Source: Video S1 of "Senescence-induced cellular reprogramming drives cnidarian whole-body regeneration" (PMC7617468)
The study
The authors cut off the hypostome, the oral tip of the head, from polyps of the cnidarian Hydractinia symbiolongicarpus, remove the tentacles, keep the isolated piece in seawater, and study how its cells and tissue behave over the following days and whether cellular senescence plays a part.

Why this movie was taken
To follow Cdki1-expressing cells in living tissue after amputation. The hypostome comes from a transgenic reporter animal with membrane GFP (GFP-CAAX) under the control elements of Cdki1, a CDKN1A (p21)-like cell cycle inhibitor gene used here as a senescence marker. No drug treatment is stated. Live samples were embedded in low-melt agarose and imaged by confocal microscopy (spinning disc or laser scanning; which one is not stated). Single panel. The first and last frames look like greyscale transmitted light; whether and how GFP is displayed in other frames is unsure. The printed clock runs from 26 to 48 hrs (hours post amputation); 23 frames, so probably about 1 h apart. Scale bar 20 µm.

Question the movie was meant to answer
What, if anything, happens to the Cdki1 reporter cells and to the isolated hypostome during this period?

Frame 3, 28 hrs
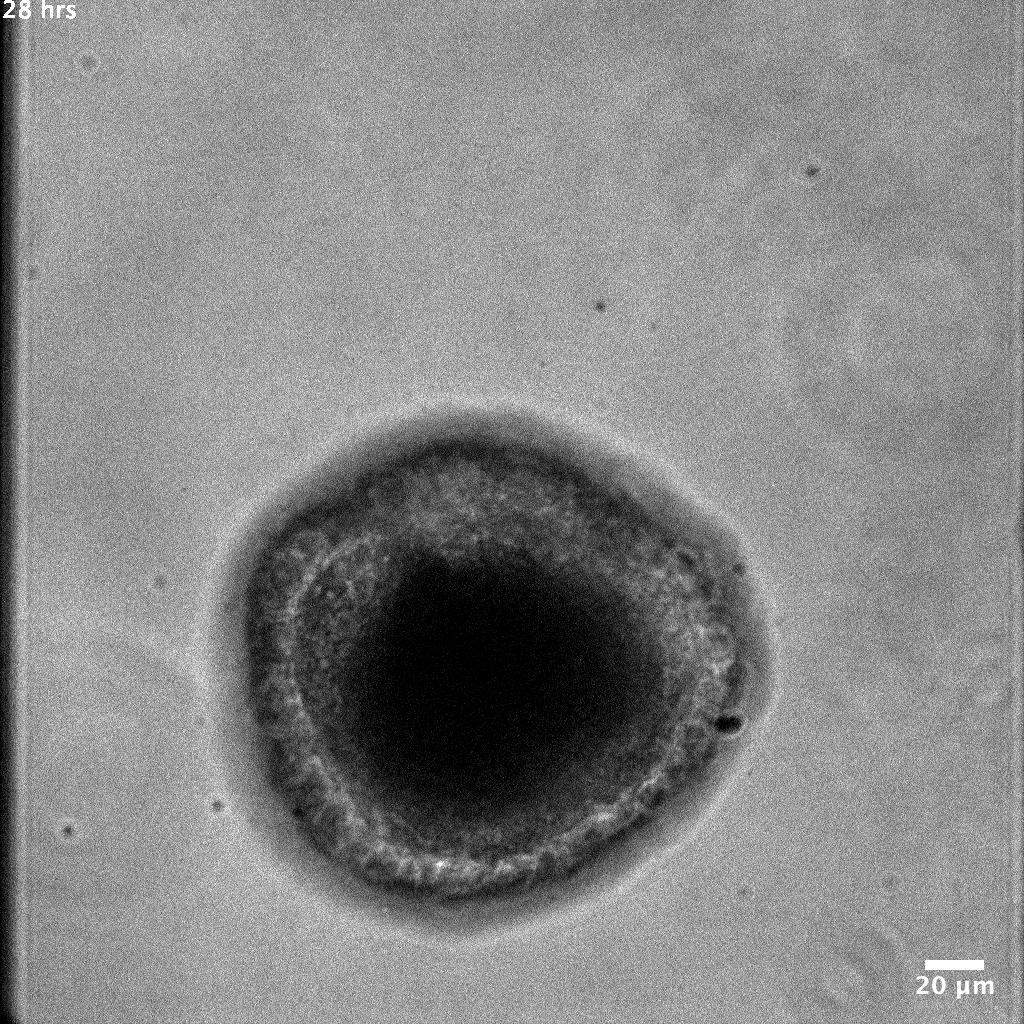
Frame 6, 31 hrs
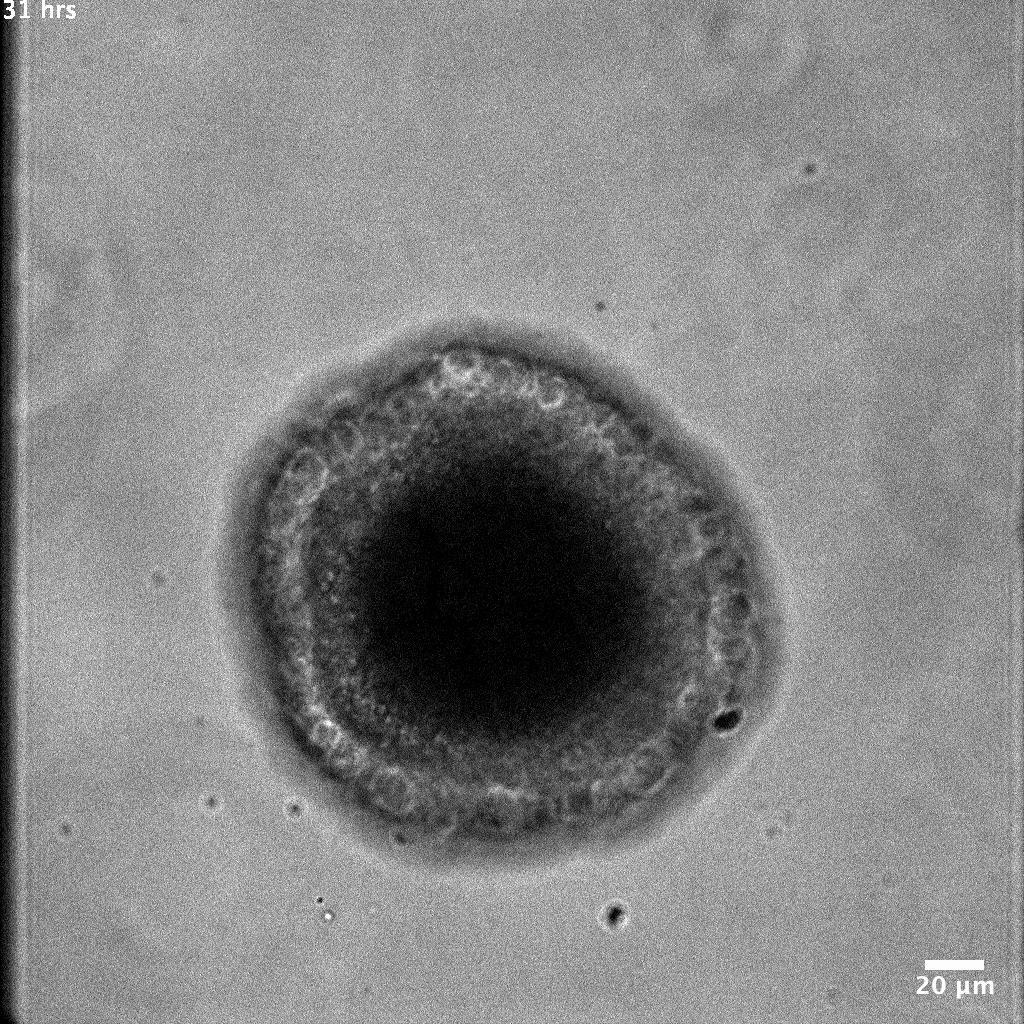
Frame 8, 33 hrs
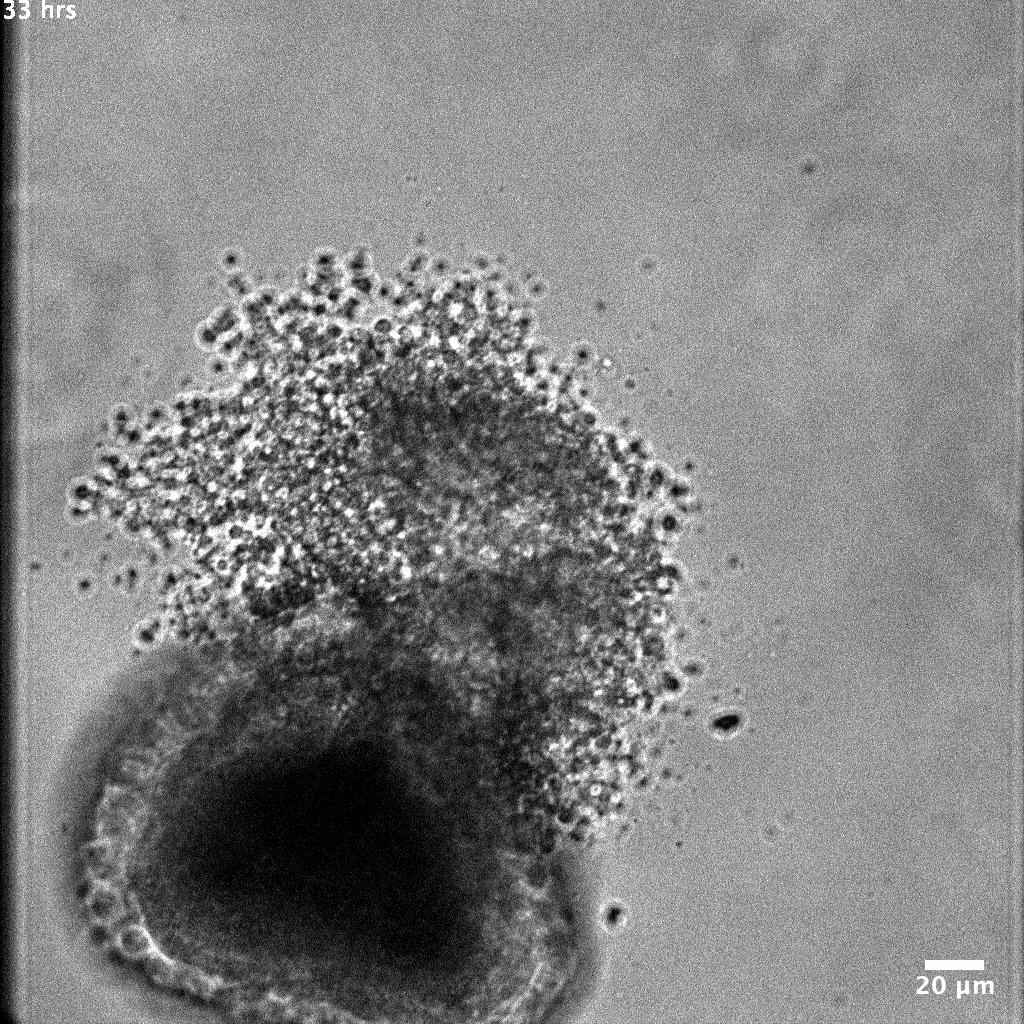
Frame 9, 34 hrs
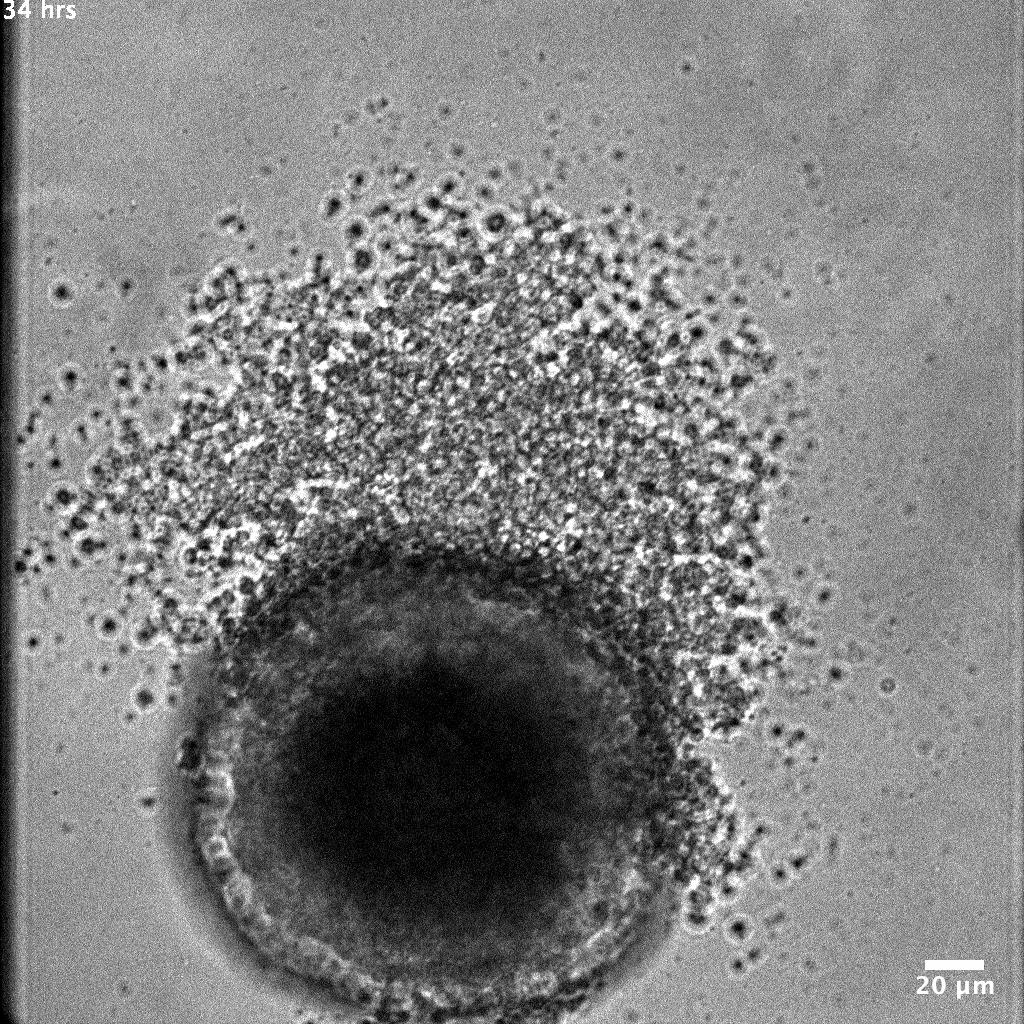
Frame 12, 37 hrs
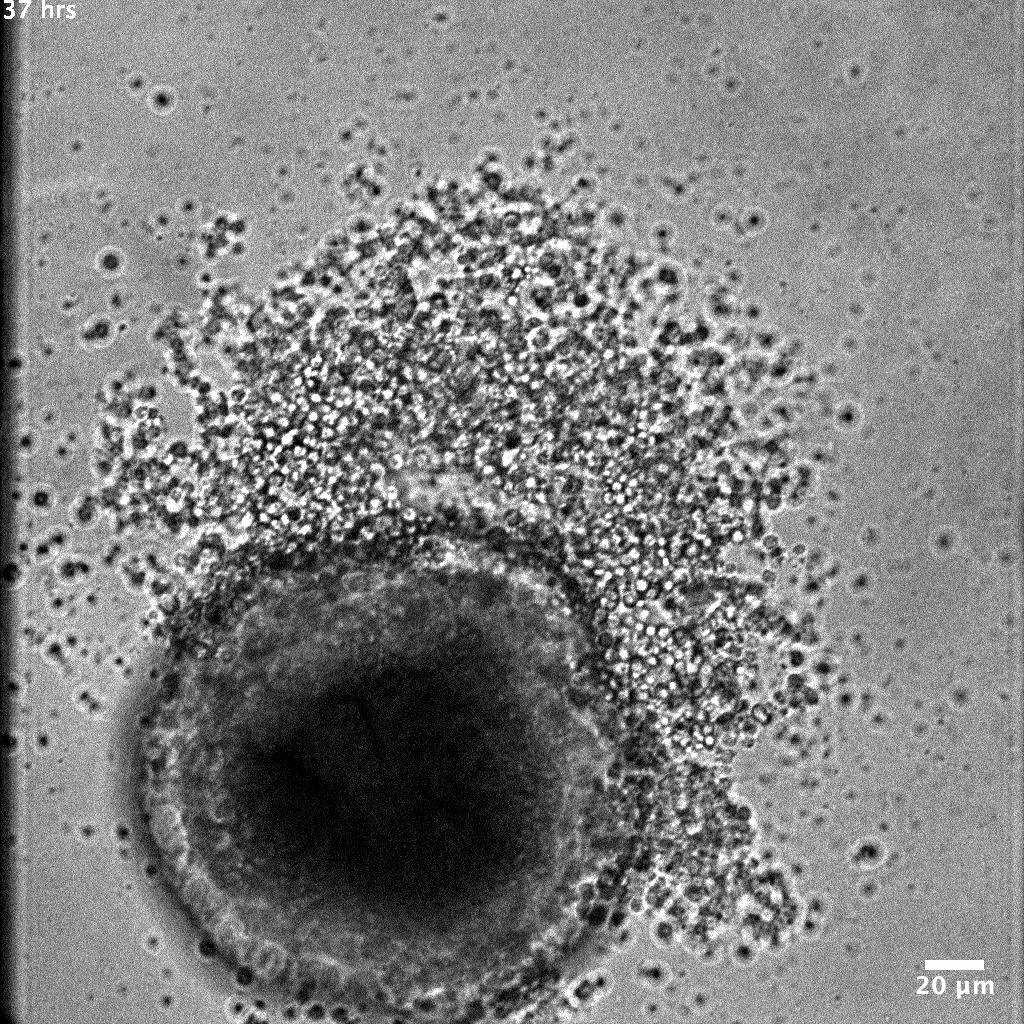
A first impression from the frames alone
Single bulk discharge of many hundreds of small bodies within one sampling interval, with the fragment thrown about 95 µm. Seen: at 32 h the outer layer is continuous and no loose mass is present. At 33 h many hundreds of bodies, mostly 3-5 µm, cover about 200 µm on one side, and much of the mass lies where the tissue had been. Fixed particles stay put, so the tissue itself moved. No second burst follows through 48 h. Inference: this was an all-or-none expulsion rather than gradual shedding. If the bodies include Cdki1 cells, it would be a way to clear senescent cells in bulk. Gut contents, dissociated cells and local rupture are equally open, because no GFP can be distinguished. The background does not mention such an event.

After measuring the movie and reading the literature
Regrowing polyp tip ejects a cell-like cloud
In one cut-off Hydractinia head piece, a cloud of many hundreds of tiny bodies came out about 33 hours after cutting and the piece then looked closed again; the authors already report this as senescent cells being expelled, although this movie cannot show that the bodies are those cells.

What cannot be tested comes first: this file has no GFP, no nuclear label, hourly frames and one animal. It shows that something came out, not what, how or why.

An isolated Hydractinia hypostome forms a closed two-layered ball around a gastric cavity. In 7 of 7 frames to 32 h the medium is clear. At 33 h a one-sided cloud is present: coarse texture goes from under 100 um2 to 16,108 and then 29,614 um2 at 34 h, and counted bodies from 3 to 296, 623 and, at 40 h, 1,051. Three of three fixed particles hold still, so the frames are not spliced. The fragment shifts 95-105 um, but it also moved 27 and 34 um at times without a discharge, so 'thrown' is an inference.

One 'single bulk discharge' is therefore 1 event in 1 hypostome. Only its onset is confined to one hour. At 33 h a dense clump lies beside an indented wall and the cloud grows by the next frame; release or spreading was still under way. A small later release could be hidden.

Did material leave the inside? Outline area does not change detectably, but 1,000 bodies would alter it by only 0.6-5%, less than the scatter. Light through the core is more telling: at most 6.4 grey levels in frames 1-8, at least 9.7 in all 15 later frames, with constant background. That fits emptying; tilt or focus after the move could also do it. The bodies fade between 43 and 48 h, by lysis or dispersal (inference). Apparent size is 3-7 um depending on method.

The source paper reports the event outright: senescent cells 'expelled, probably through the mouth ... between 30-40 hours', with frames from this movie and a cartoon in Fig 3F. The first reader's idea is the authors' conclusion. Two things in the paper pull against one purge clearing everything: Fig 3G still shows many GFP spots inside at 2 and 3 dpa, and SA-beta-gal stays strong at 3 dpa in 50/50 light-activated hypostomes (Fig 5D). The first is probably from other specimens and GFP may persist; the second is forced senescence. They are tensions, not refutations. Fig S5, cited for the expulsion, was unavailable.

The nearest outside work is on Hydra, where regenerating balls rupture, expel debris and reseal.

Verdict: real in this one fragment, already published from this movie; the link to senescent cells is plausible but untested here.

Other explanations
(The first three concern content and cause, and can overlap.) (1) Authors' reading, bulk clearance of senescent Cdki1+ cells: about 30% that these are the main component. FOR: GFP cells move inward at 2 dpa and are absent at 6 dpa (Fig 3G); SA-beta-gal fades by 3 dpa (Fig 3C). AGAINST: no GFP in this file; Fig 3G still shows many GFP spots inside at 2 and 3 dpa, after the stated 30-40 h; in Fig 5D SA-beta-gal is still strong at 3 dpa in 50/50 light-activated hypostomes, so senescent cells can remain beyond the window, though that is forced senescence. (2) General cavity contents (shed cells of any type, mucus, nematocyte or gland material, food remains), not specific to senescence: about 45%. FOR: small bodies, release in bulk. AGAINST: nothing here; equally untested. (3) Mechanical or light damage or rupture in agarose as the trigger: about 25%. AGAINST: rim looks intact for the following 14 h, but Hydra ruptures also reseal. (4) Whole-fragment dissociation: under 5%; rim persists to 48 h. (5) Splice or display artefact: under 2%; fixed particles match.

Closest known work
Nearest: PMC7617468 (source, opened): same event, same movie, same clearance idea; only the measurements here are additional. Nearest outside: PMC11925399 (opened): regenerating Hydra fragments rupture, and 'visible expulsion of tissue debris from the hole' is a scoring criterion; differs in being freshwater, recurrent and unrelated to senescence. PMC8664257 (opened) and PMC12358849 (opened): inflation, rupture and deflation of Hydra spheroids and aggregates; no cell clearance. PMC2432043 (opened): green hydra expel algae in pinched-off cell pieces during feeding. PMC7617490 (opened): apoptosis in Hydractinia metamorphosis; no expulsion in the passages read. PMC6818176 could not be read.

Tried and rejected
Stage jump or splice: rejected, 3 of 3 fixed particles. Noise or rescaling: rejected. Reading GFP from the file: impossible. Outline shrinkage as a test of loss: withdrawn, expected 0.6-5% for 1,000 bodies is below scatter. My earlier statement that the core is unchanged held only for the <45 mask; central brightness and the <20 area do change. LoG sizing alone: rejected. Single-body tracking: not attempted, cloud pattern correlates only 0.10-0.34 between hours.

